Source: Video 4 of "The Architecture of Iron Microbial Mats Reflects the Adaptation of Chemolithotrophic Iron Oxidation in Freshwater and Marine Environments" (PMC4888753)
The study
The authors image intact iron mats from a freshwater site in Maine and from deep-sea vents at Loihi Seamount, Hawaii, and culture freshwater sheath-forming iron-oxidizing bacteria. Sheaths are tubular structures of iron oxyhydroxide associated with these bacteria; how they form had not been followed in detail.

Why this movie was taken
It is part of the live culture work. Mat material from an iron seep in Rittenhouse Park, Delaware, was used to inoculate an enrichment of Leptothrix-like organisms (not a pure culture). Such cultures were grown in filtered environmental water in glass capillaries or slide chambers, with iron sulfide at one end and air at the other, giving opposing Fe(II) and oxygen gradients. The gradient direction in this view is not stated. It is a greyscale light micrograph time lapse, single panel, with no fluorescent marker described. The file has 5 frames; the interval is not stated and no clock is printed. Scale bar 20 µm.

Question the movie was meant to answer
How do the cells and the sheath change over time, and where are the cells relative to the sheath?

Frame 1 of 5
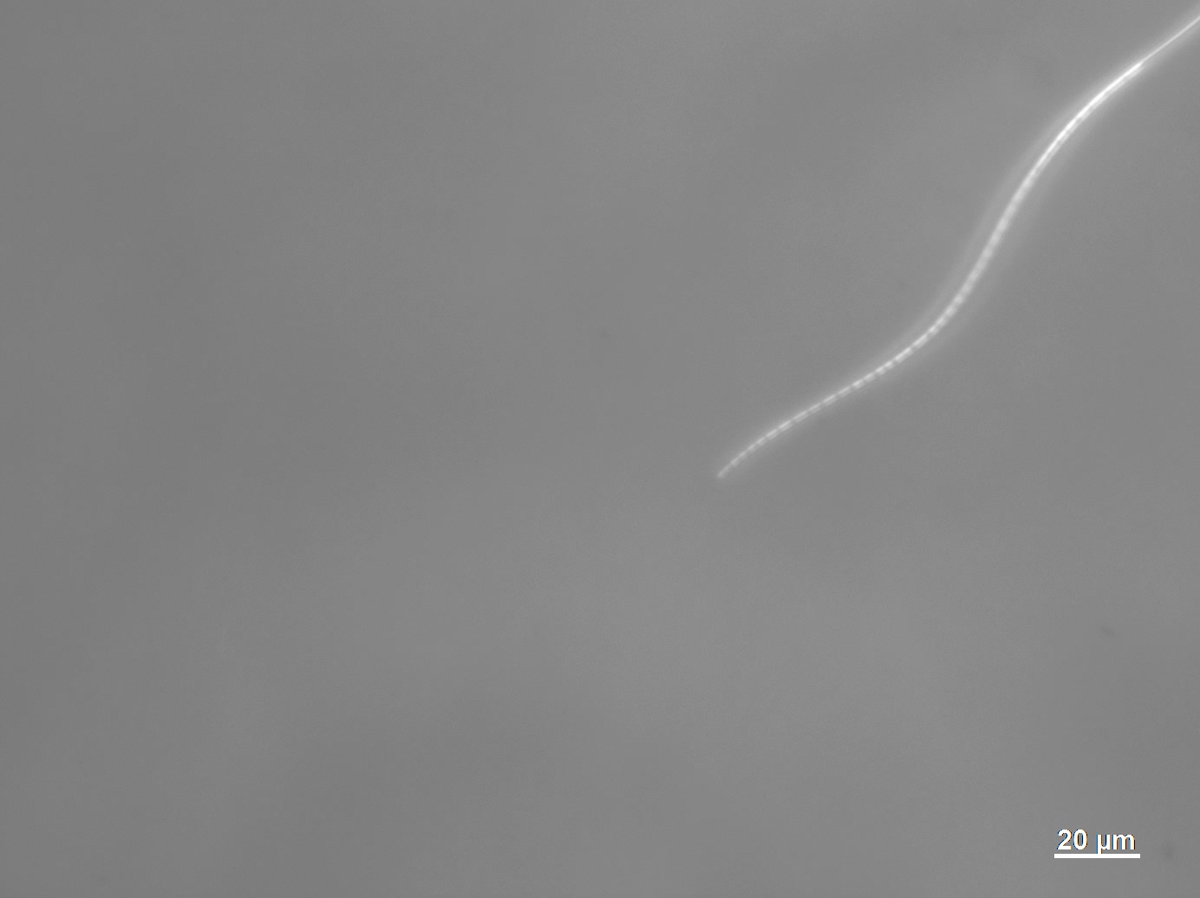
The system is a filament of Leptothrix-like iron-oxidizing bacteria, rod-shaped cells joined end to end and living between opposing supplies of Fe(II) and oxygen. In related Leptothrix, cells secrete a fibrous organic sheath of polysaccharide and protein (PMC5037351), and iron oxyhydroxide deposits on it as Fe(II) is oxidized by the cells or abiotically. The tube holds the chain together and probably helps keep mineral off the cell surfaces. Cells can divide within it, and can also slide along it or leave it, so an old sheath may be empty.

The movie can test whether the chain lengthens by division along its length, whether the cells advance together and leave sheath behind, and where new sheath appears relative to them.

At this point the filament is an intact, unbranched chain with one free end in open medium. About 40 segments, most simply individual cells with septa or narrow gaps between them, fill it without a break for about 140 µm back from the tip. They are not all alike: most are 2.5-4 µm long, while several at the rear reach about 5 µm, perhaps because those cells are longer or nearer to dividing. Behind the last segment the filament drops abruptly to a thin, unsegmented line, which is probably sheath without cells. A faint double edge runs along some of the cells, including near the tip, but it could be the cell margins as easily as a close-fitting young sheath.

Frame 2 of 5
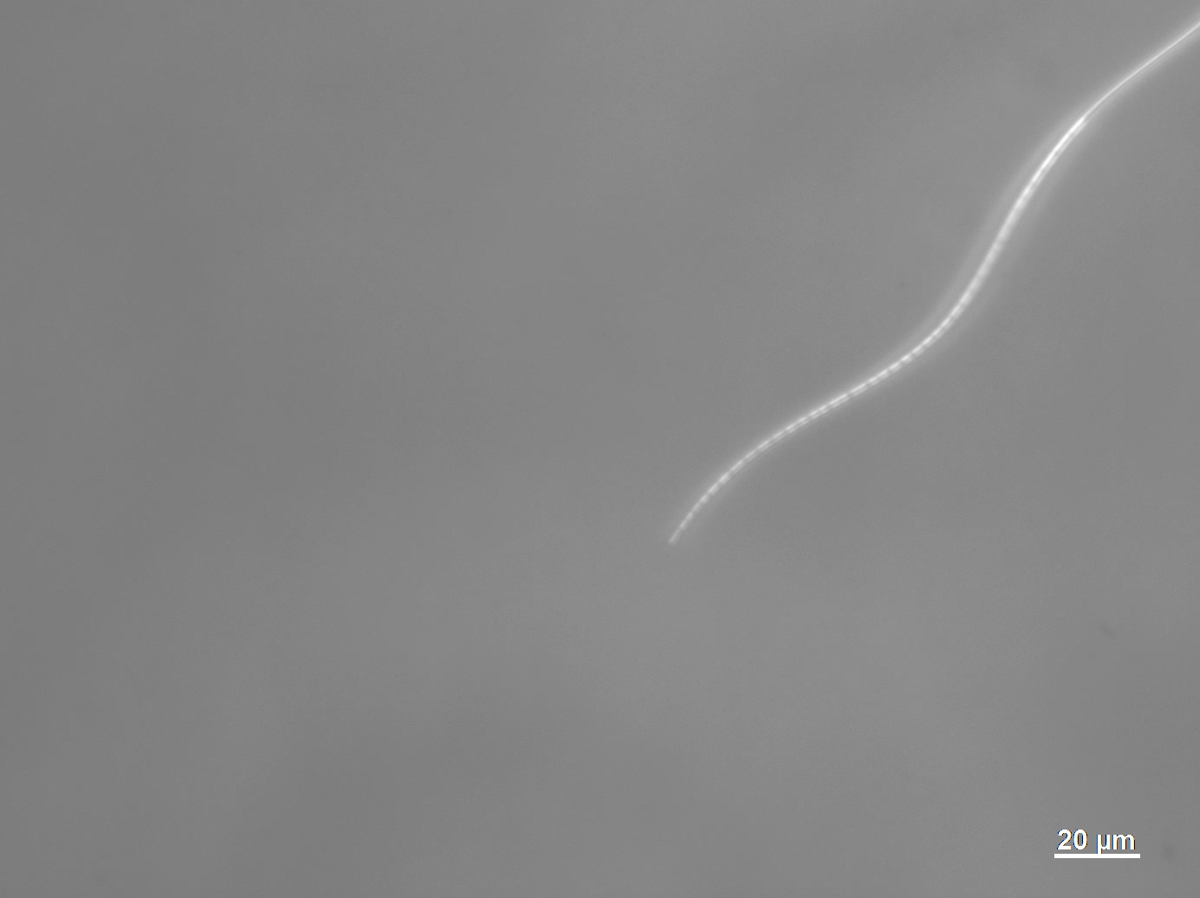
The chain of cells is advancing as a unit and leaving a tube behind its last cell. The tip has moved about 18 µm into open medium, curving on the way, and the last cell has moved forward by the same distance, so the chain is still about 140 µm long. Individual cells can be recognised by their lengths and spacing: the same sequence of long and short segments, in the same order, has simply shifted forward by about 18 µm. This is direct evidence of movement, because division along a fixed chain would add boundaries, stretch the spacing and leave the rear in place, and none of this is detectable.

The older bends keep their shape and have shifted sideways by only about 1 µm, so the cells follow the track already laid while the tube around it stays put. The thin line now extends through the stretch the last cells occupied before, with a faint second line beside it, as expected if a sheath remains after cells leave. New sheath is presumably secreted along or near the moving cells, but neither the secretion nor what propels them is visible. In related L. ochracea, chains of about ten cells have been seen leaving their sheath and making a new one ahead (PMC5037351). Staying ahead of the mineralizing tube would keep the cells from being encrusted.

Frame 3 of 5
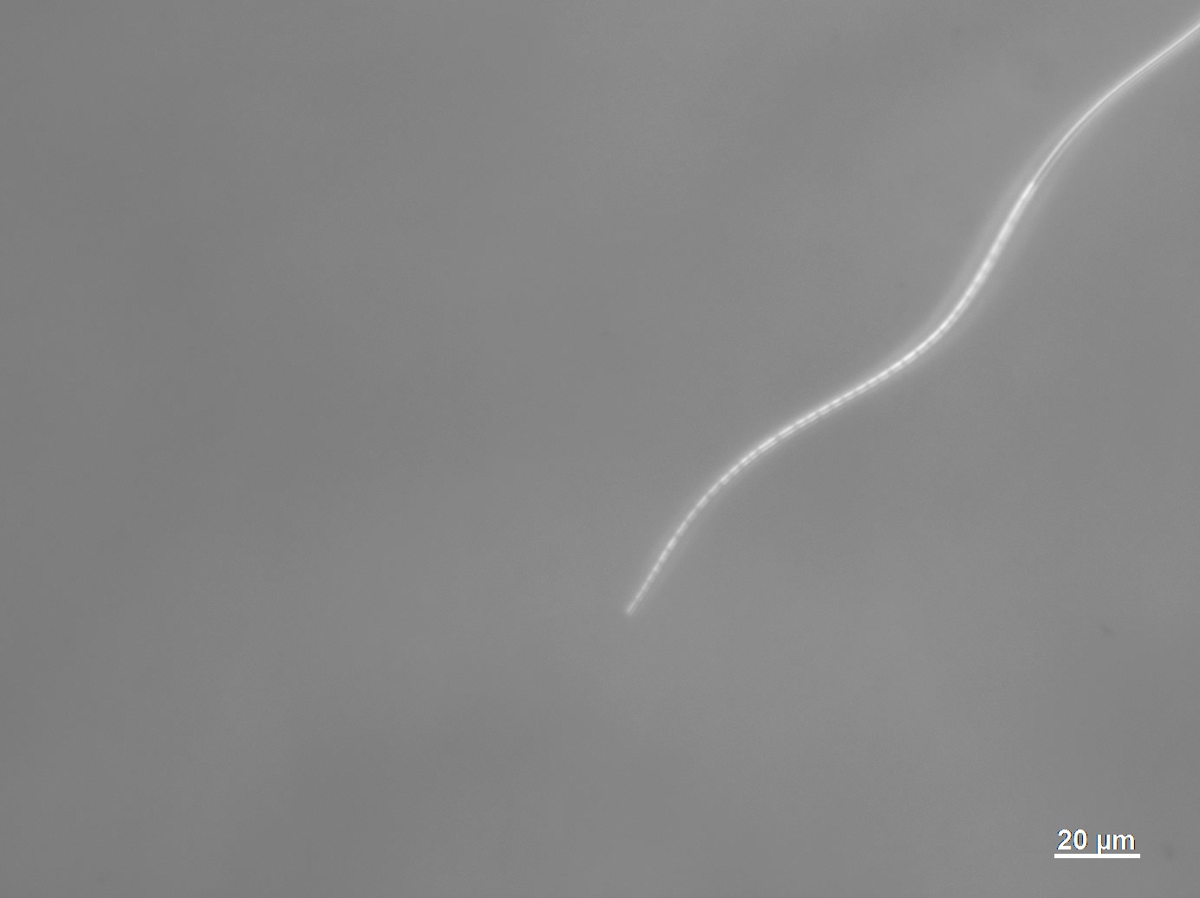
The chain of cells keeps moving forward as a unit and is leaving an empty sheath behind its last cell. Tip, recognisable cells and rear have all advanced another 19-20 µm, this time on a nearly straight course in the direction the tip already pointed. The cells keep their order and spacing from front to rear, with no new boundary between them, so neither net growth nor a completed division is detectable over this interval. The older bends hold their place while the cells pass along them, which rules out drift or a focus shift as the explanation.

Just behind the last cell, where cells sat in the previous frame, two fine parallel lines about 1.3 µm apart now stand out, most simply the walls of a hollow tube, though diffraction could contribute. The spacing is close to the roughly 1.1 µm (at most 1.7 µm) diameter of mineralized Leptothrix sheaths measured elsewhere (PMC12078188), and close to the width of the cells themselves, so the tube would fit them snugly. Because it is there as soon as the cells leave, it must already have surrounded the rear cells, with iron oxyhydroxide probably making it refractile. It need not be new: this stretch was already full of cells at the start, so the tube could be older than the movie. Where secretion begins and what drives the cells remain unseen.

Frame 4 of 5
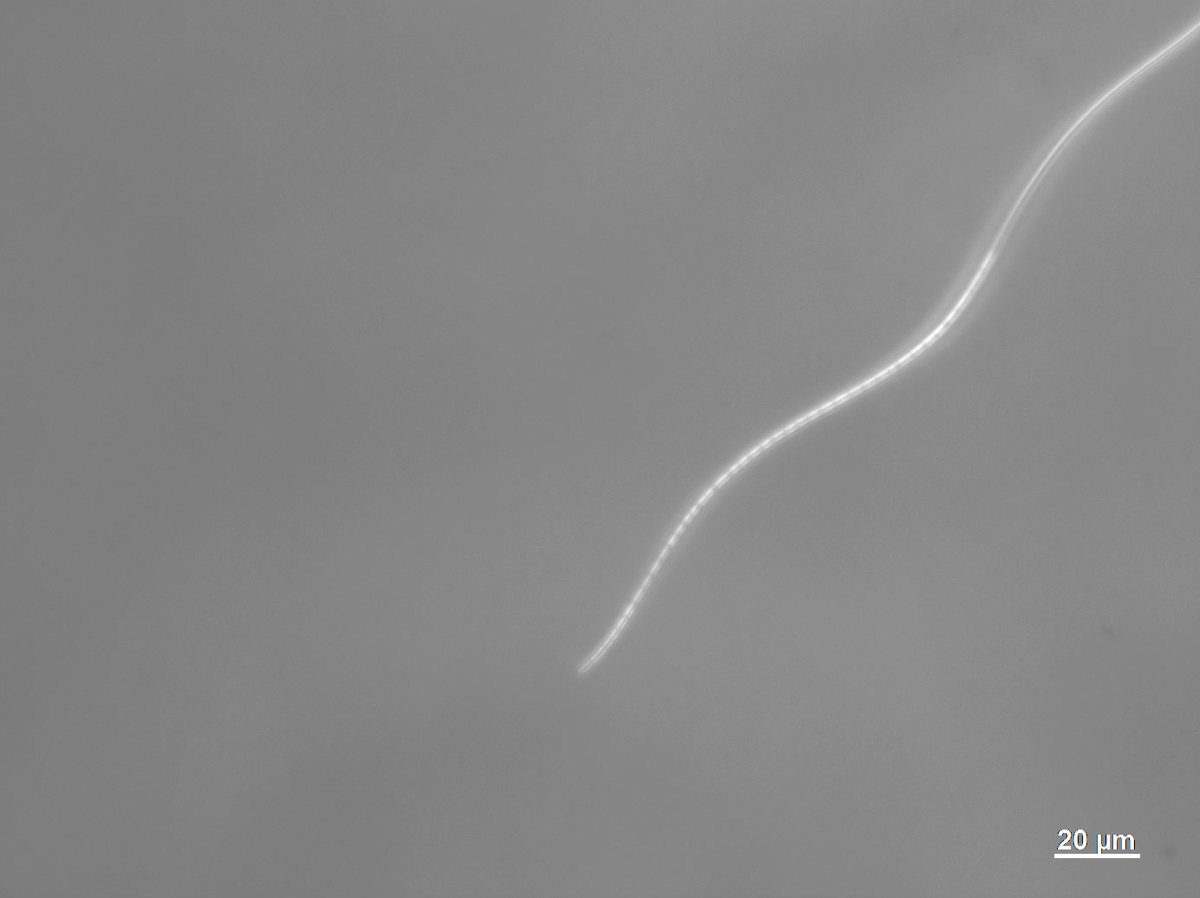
The cell chain keeps moving at a similar pace per frame, lengthening the empty sheath behind it. Tip and rear have each gone about 19 µm farther and the same cells can still be followed by their spacing, so the chain is still near 140 µm long and division adds no detectable length. The newly vacated stretch keeps the bend the cells occupied, so the sheath is already stiff or anchored enough to hold its shape when the last cell leaves.

The front is held in place too. The filament now runs through the previous tip position, and the bend that the leading cells laid down earlier has moved sideways by only a few tenths of a micrometre while cells travelled through it. Something, either a young sheath or adhesion to the glass, therefore fixes the track close behind the tip.

The leading cells have swung back against their earlier turn, so the track is a winding one, probably through steering or small deflections at the free tip.

Near the tip, a paired outline becomes sharper and the boundaries between cells fainter, although the same short segments continue to the end. It could be a thin young sheath around the leading cells, but similar paired edges run along cells elsewhere in the chain, and a tip tilting through focus would sharpen them, so it does not settle where secretion begins.

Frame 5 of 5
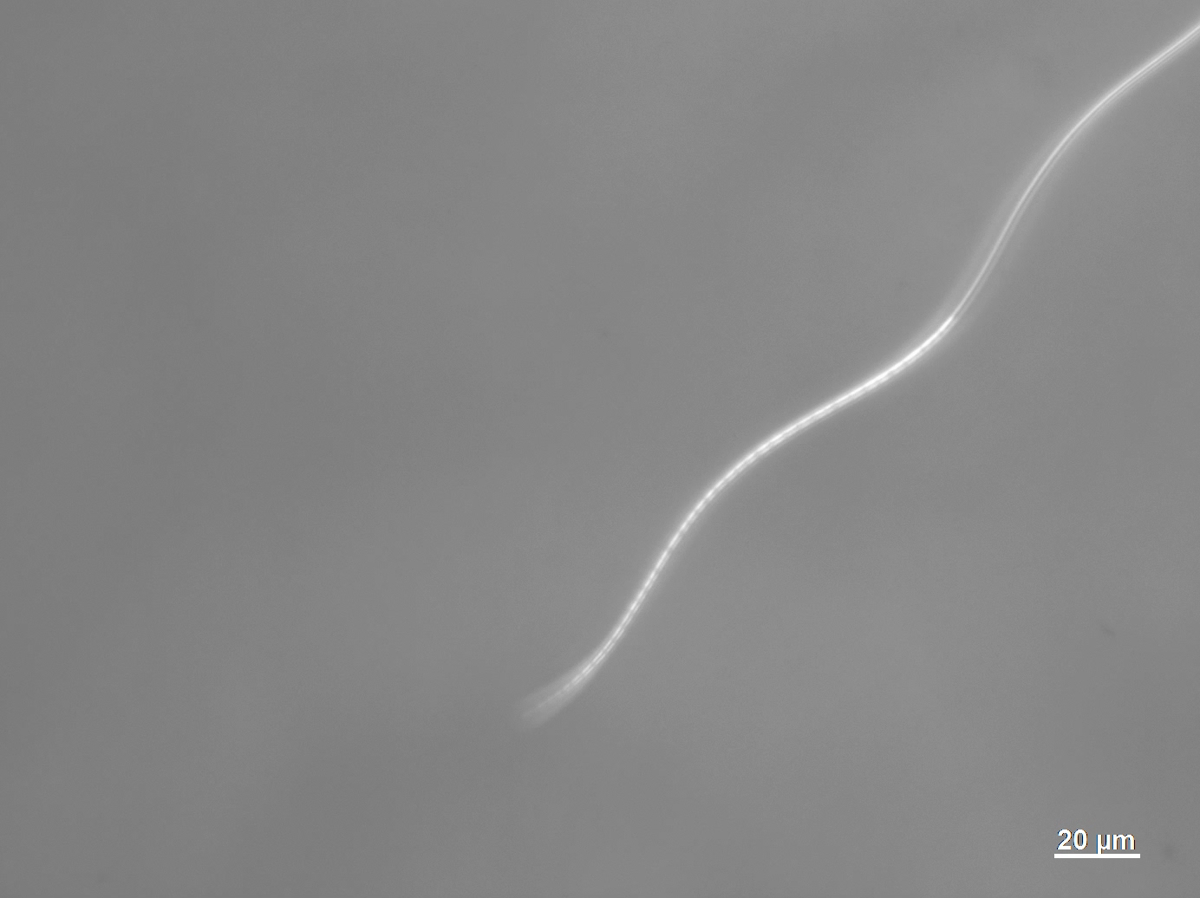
The cell chain has moved on by about one more step, still adding empty sheath behind its last cell. The rear and the recognisable cells advanced about 17-18 µm, roughly 74 µm each over the movie, while the chain stayed near 140 µm. Its cell boundaries can be matched back to the first frame wherever they are in focus, with no new one appearing and no cell left behind. The empty tube therefore lengthens because a constant group of about 40 cells travels forward, not because the chain grows by division. The cells occupy the leading end, and the newly vacated stretch again keeps its bend and shows paired, wall-like lines.

The leading cells continue the turn begun in the last frame, and the front 15 µm or so blurs out of focus while the cells just behind stay sharp. The tip is therefore probably also moving in depth, so the track is three-dimensional. This makes defocus a likelier cause of the paired outline near the tip in the last frame and weakens the young-sheath reading.

Secretion probably occurs along the chain, but its site and the propulsive force remain unresolved. Without the gradient direction, whether the cells are tracking oxygen or Fe(II) is unknown.

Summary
A chain of about 40 Leptothrix-like cells, about 140 µm long (mean segment 3.5 µm), travels at the leading end of a tube and leaves it empty behind. No interval is given, so time is in frames. From frame 1 to 5 tip and last cell each advanced 17-20 µm per frame, about 74 µm in all. Individual cells can be followed by their lengths and spacing: order and spacing are preserved, no new boundary appears and no cell is lost, so division cannot explain the advance. Each vacated stretch kept its bends and showed paired wall-like lines about 1.3 µm apart, faint in frame 2 and clear from frame 3, fitting a hollow sheath. In frame 5 the leading cells left the focal plane.

In related Leptothrix, secreted polysaccharide and protein form the sheath and iron oxyhydroxide deposits on it; neither step is resolved here. Chains of about ten L. ochracea cells were reported to leave their sheath at 1-2 µm per minute, whereas L. cholodnii lengthens by division anywhere in the chain (PMC5037351). This chain behaves like the former. If its speed were similar, frames would be about 10-20 minutes apart, which is a guess. Moving on probably keeps cells clear of the mineral and lets them hold a favourable position between Fe(II) and oxygen.

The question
The movie answers this partly. Frames 1-5 show clearly that the cells occupy the leading end and advance together, while the empty stretch behind lengthens; frames 3-5 best show its probable walls. Where and when the sheath forms is not settled. Every stretch vacated by frame 5 was already occupied in frame 1, because the last cell never reached the original tip position, so the exposed tube may predate the movie. New sheath around the front is suggested by the new bends staying fixed, to within about half a micrometre, as cells pass (frames 2-5), but adhesion to the glass or naked leading cells remain possible. In L. ochracea, moving chains are thought to excrete fibrils that are mineralized at once (PMC13386937).

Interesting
1. Front, middle and rear cells move by nearly equal distances in each interval, and spacing changes by well under 1%. The cells must be mechanically linked or closely coordinated, perhaps pushed or pulled by a few, or driven by the sheath and mineral they make, as has been proposed (PMC11412304, PMC13386937). I am confident of the motion, not the mechanism. Laser-cutting the chain, or tracking beads on cells and sheath, would test it.

2. The leading cells turn one way, run nearly straight, then curve back and finally move out of focus, while following cells keep to the track. This could be active steering or passive bending at a free tip. The turns are clear; their cause is a guess. Another movie of this study is described as growth toward higher oxygen, but the gradient is unknown here. Reversing the Fe(II) and oxygen gradients while imaging in three dimensions would test it.

3. The vacated tube already holds its shape at the last cell, so stiffening or anchoring probably occurs alongside the cells. I am moderately sure, since adhesion to glass could do the same. Pulsed lectin labelling with an iron stain would date secretion and mineralization along the chain; gentle flow would test stiffness.

